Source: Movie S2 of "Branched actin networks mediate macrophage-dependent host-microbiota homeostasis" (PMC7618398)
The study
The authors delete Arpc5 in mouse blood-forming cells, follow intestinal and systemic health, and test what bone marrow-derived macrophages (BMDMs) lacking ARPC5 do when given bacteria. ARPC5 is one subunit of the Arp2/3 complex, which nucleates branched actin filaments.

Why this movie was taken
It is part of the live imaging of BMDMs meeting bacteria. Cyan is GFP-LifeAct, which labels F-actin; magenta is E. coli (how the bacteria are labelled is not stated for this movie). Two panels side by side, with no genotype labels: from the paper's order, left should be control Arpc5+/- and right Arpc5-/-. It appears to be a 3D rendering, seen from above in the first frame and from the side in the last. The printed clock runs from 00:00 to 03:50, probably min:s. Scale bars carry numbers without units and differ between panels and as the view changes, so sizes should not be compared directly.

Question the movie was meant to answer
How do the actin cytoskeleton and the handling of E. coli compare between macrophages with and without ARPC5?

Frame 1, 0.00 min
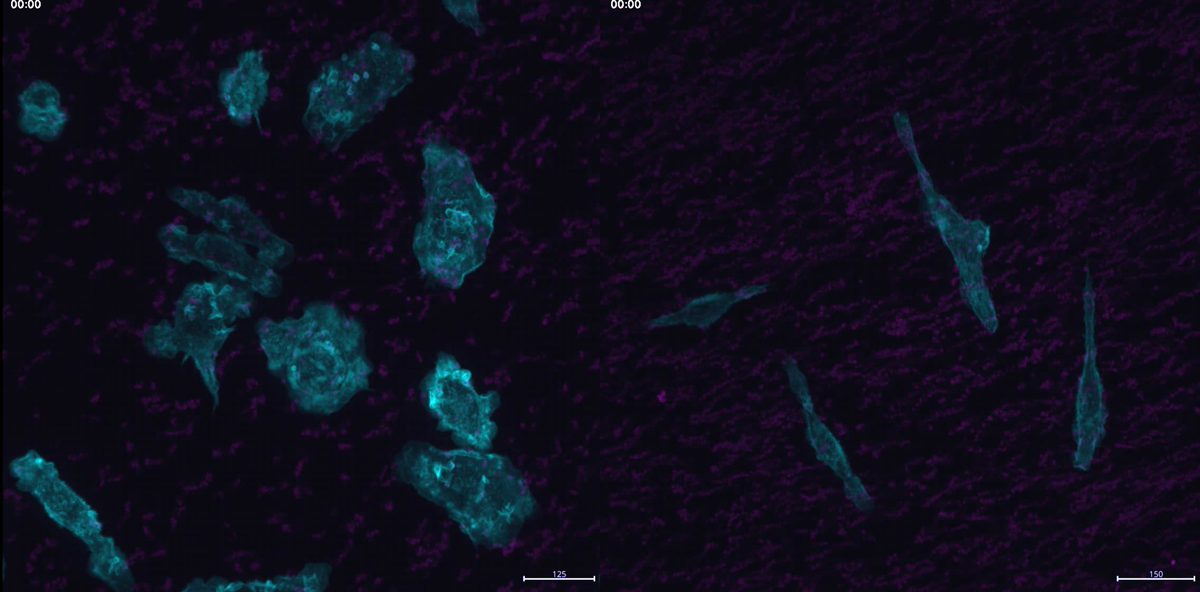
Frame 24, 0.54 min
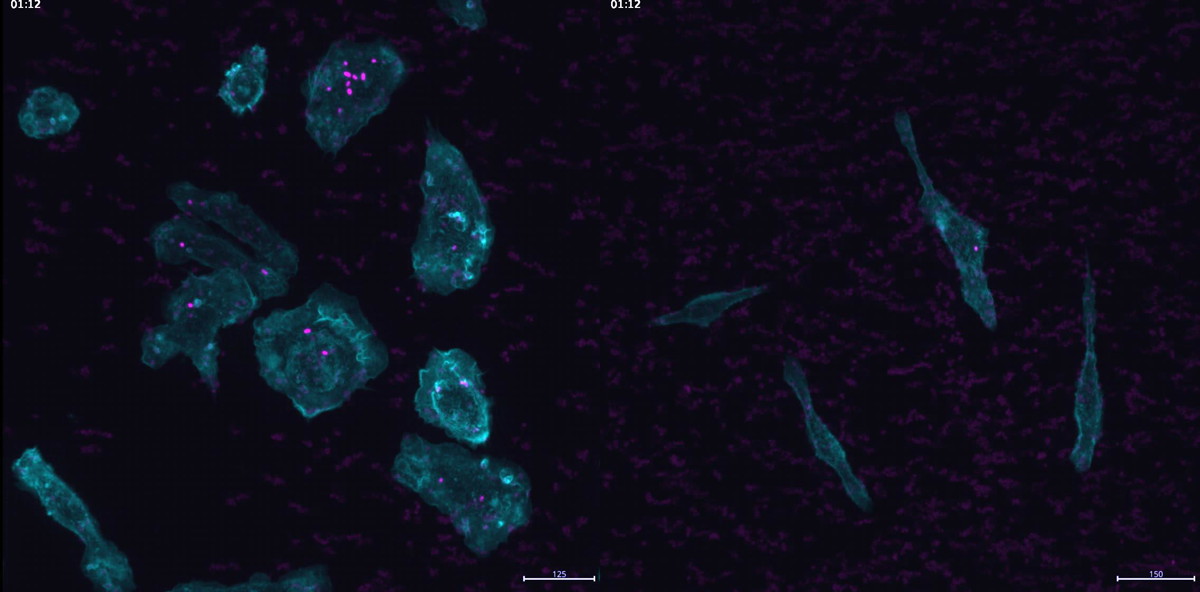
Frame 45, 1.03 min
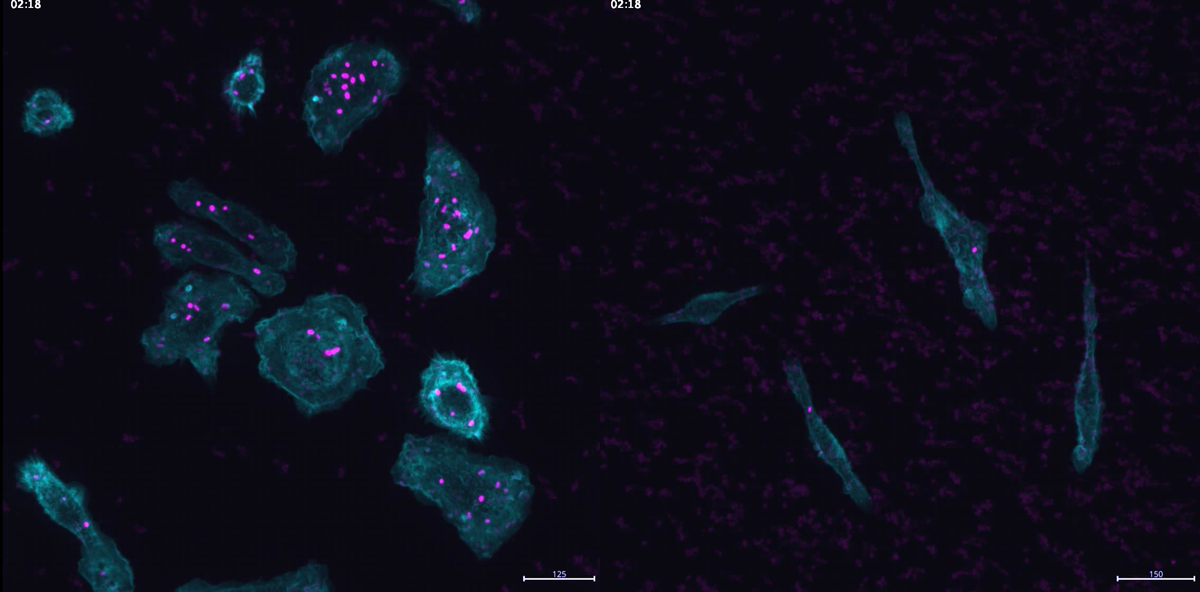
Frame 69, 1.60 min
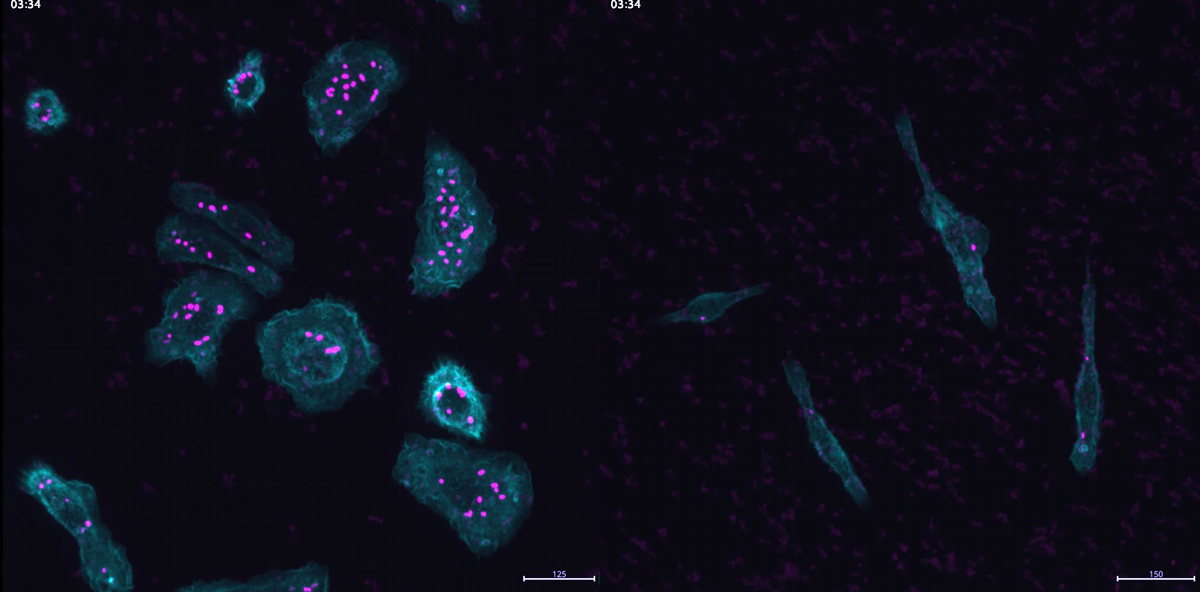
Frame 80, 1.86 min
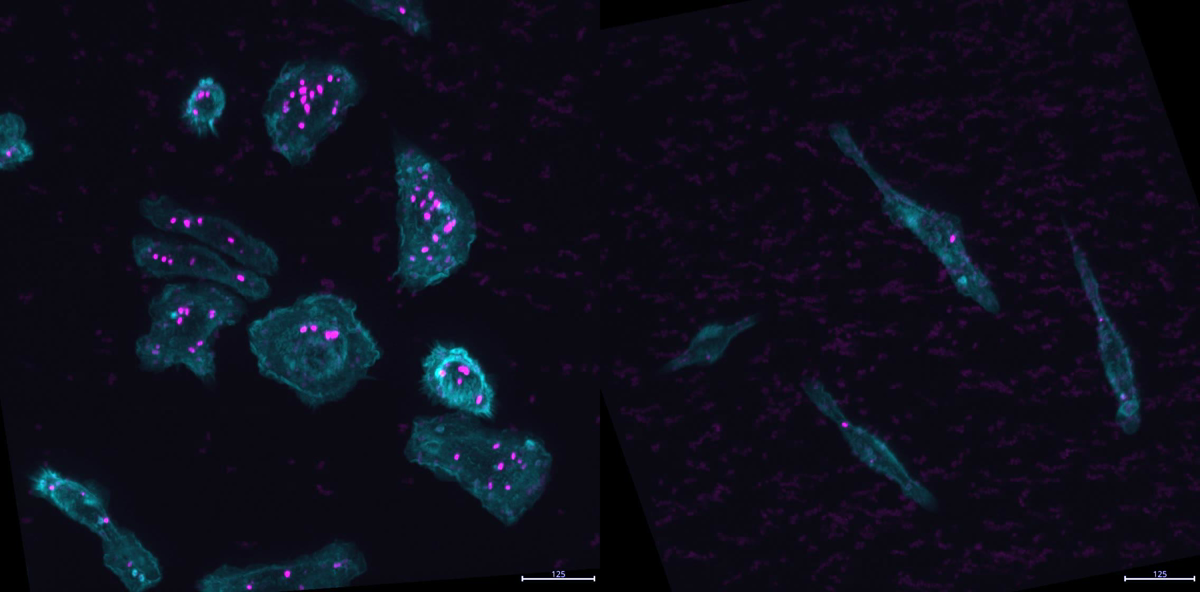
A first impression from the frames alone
One site is used repeatedly: an F-actin flash, then one bright E. coli, then more bacteria brightening directly beside it. Seen: a compact F-actin focus flares over the central body at about 00:12 and is gone by 00:28. One of the cell's first two bright bacteria appears at nearly the same place by about 00:56. By 01:40 this signal has become a doublet, and by 02:18 a longer chain. The other early bacterium gains a close neighbour by about 02:09. The wide lamella gains no comparably bright bacteria. Known: phagocytic cups are sites of local branched actin assembly and normally shed actin after closure. Inference: this cell may have a capture hot spot, where receptors or a primed membrane region take bacteria one after another. Alternatives are a chain or dividing pair whose members enter one by one, a small clump, or later phagosomes gathering at an older one. No equally bright isolated flash is obvious from above for the later members, so they may enter differently.

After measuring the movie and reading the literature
Neighbouring bacteria brighten; repeated capture not shown
In one macrophage, bacteria lit up beside bacteria already lit, but in the clearest pair a faint signal was probably already at the second place, and across the field new bright bacteria were no more crowded around old ones than chance would give, so a reused capture site is not shown.

When a macrophage swallows a bacterium, actin gathers into a cup, then leaves once it is inside. The first reader thought one spot on a round control cell did this repeatedly: an actin flash, one bright E. coli, then others beside it.

What is seen, in one cell: an actin focus flares in the first volumes; two bacteria turn bright at about 44 s; one gains a bright neighbour at about 90-118 s, the other at about 128-138 s. Only 25 distinct volumes underlie the top view, one per 9.4 s.

The sequence is less clean than described. Actin does not vanish by 00:28; it dims and stays as a ring until about 53 s. At first it lies midway between the doublet's two members; by 44-53 s it is 3 px from the later one and 12-13 px from the earlier. A faint magenta strip lies there before the later member lights up. This suggests both were present together. It is not proof: at the moment the first lights, the strip is no brighter than equally strong actin elsewhere (p=0.076), though it is somewhat brighter before and after (p=0.02-0.03, uncorrected). The second doublet has no convincing precursor.

Nor is prior presence a general rule. Of 15 later sites close to an earlier one, 9 could be judged and 3 showed a faint signal when the earlier one lit; distant sites gave 11 of 34.

The test a hot spot needs is crowding. Over 68 brightening sites in the left panel, 24% of new sites lie within 12 px of an earlier one, against 44% for random points in the occupied area, and no more than after shuffling onset order. Against my reading, the median distance is slightly shorter than shuffled (p=0.018; 0.049 with another detector), comparable to a planted 30% effect (p=0.029). It is not significant in three subsets (p=0.12-0.20). The area test finds 60% planting and misses 30%. A weak effect therefore remains possible.

Sites had an earlier actin peak in 40 of 68 cases against 42% expected (p=0.0024), so the idea that later members enter without actin is not supported. Movie S1 shows cup, actin loss, bright bacterium in its one followed capture, with the bacterium dimming inside the cup first.

The paper shows single capture in Fig. 4D and this field in Fig. 4E, without neighbour analysis. Sequential engulfment of adjacent beads is published. Why bacteria brighten, and whether the pair was joined, are untested. I judge this ordinary uptake of close-lying bacteria.

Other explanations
1. Capture hot spot: about 10%. For: onset order has a weak effect, median distance to earlier sites 15.7 px against 17.9 shuffled, p=0.018, and p=0.049 median, 0.023 mean with another detector; a planted 30% contagion gave a similar p=0.029, so this size of effect fits a weak hot spot. Six of 9 usable near later sites had no detectable earlier dim signal, as fresh arrivals would. Against: fraction within 12 px equals the shuffle (0.25 and 0.25, p=0.64); three cell subsets lean the same way but none is significant (p=0.12-0.20); against random points in the occupied area new sites are farther apart (15.7 against 13.0 px; 24% against 44% within 12 px). That area test detected 60% planting and missed 30% (p=0.53).
2. Independent captures close by chance: about 30%; best for P4 and most near pairs elsewhere.
3. Later phagosome moving to an older one: about 5%. P3 seems to brighten in place, but the gap filling toward P2 would also suit a short movement.

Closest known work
PMC13117700 (opened, passages), nearest: adjacent IgG beads are engulfed one after another, read as local promotion of uptake. Same: neighbours in sequence. Differs: pre-attached beads; free E. coli here. Nothing established here is left as new; a local effect for bacteria would be a variant of it. PMC7948798 (opened, passages): 3D imaging of cups from ruffles; no repeat-site test. PMC5012892 (opened, passages): pHrodo E. coli in BMDMs are dark when bound or free, bright in acid compartments; no actin. PMC8585483 (abstract only): Arp2/3-driven actin teeth. The index is limited.

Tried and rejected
First clustering test merged P4 into P1's track; redone. Hollow bacteria are a display effect of gain; pixels are filled. Fixed-point traces drift with the bacteria; a line kymograph replaced them. Earlier claims narrowed after a check: that P3 was surely present, that prior presence explains pairs in general, and that the flash itself lies on P3. S1's tracked bacterium dims from about 240 to 94 in the actin cup before reaching 250, so its brightening is partly recovery; focus change not excluded. Right panel not tested: too few bright bacteria.

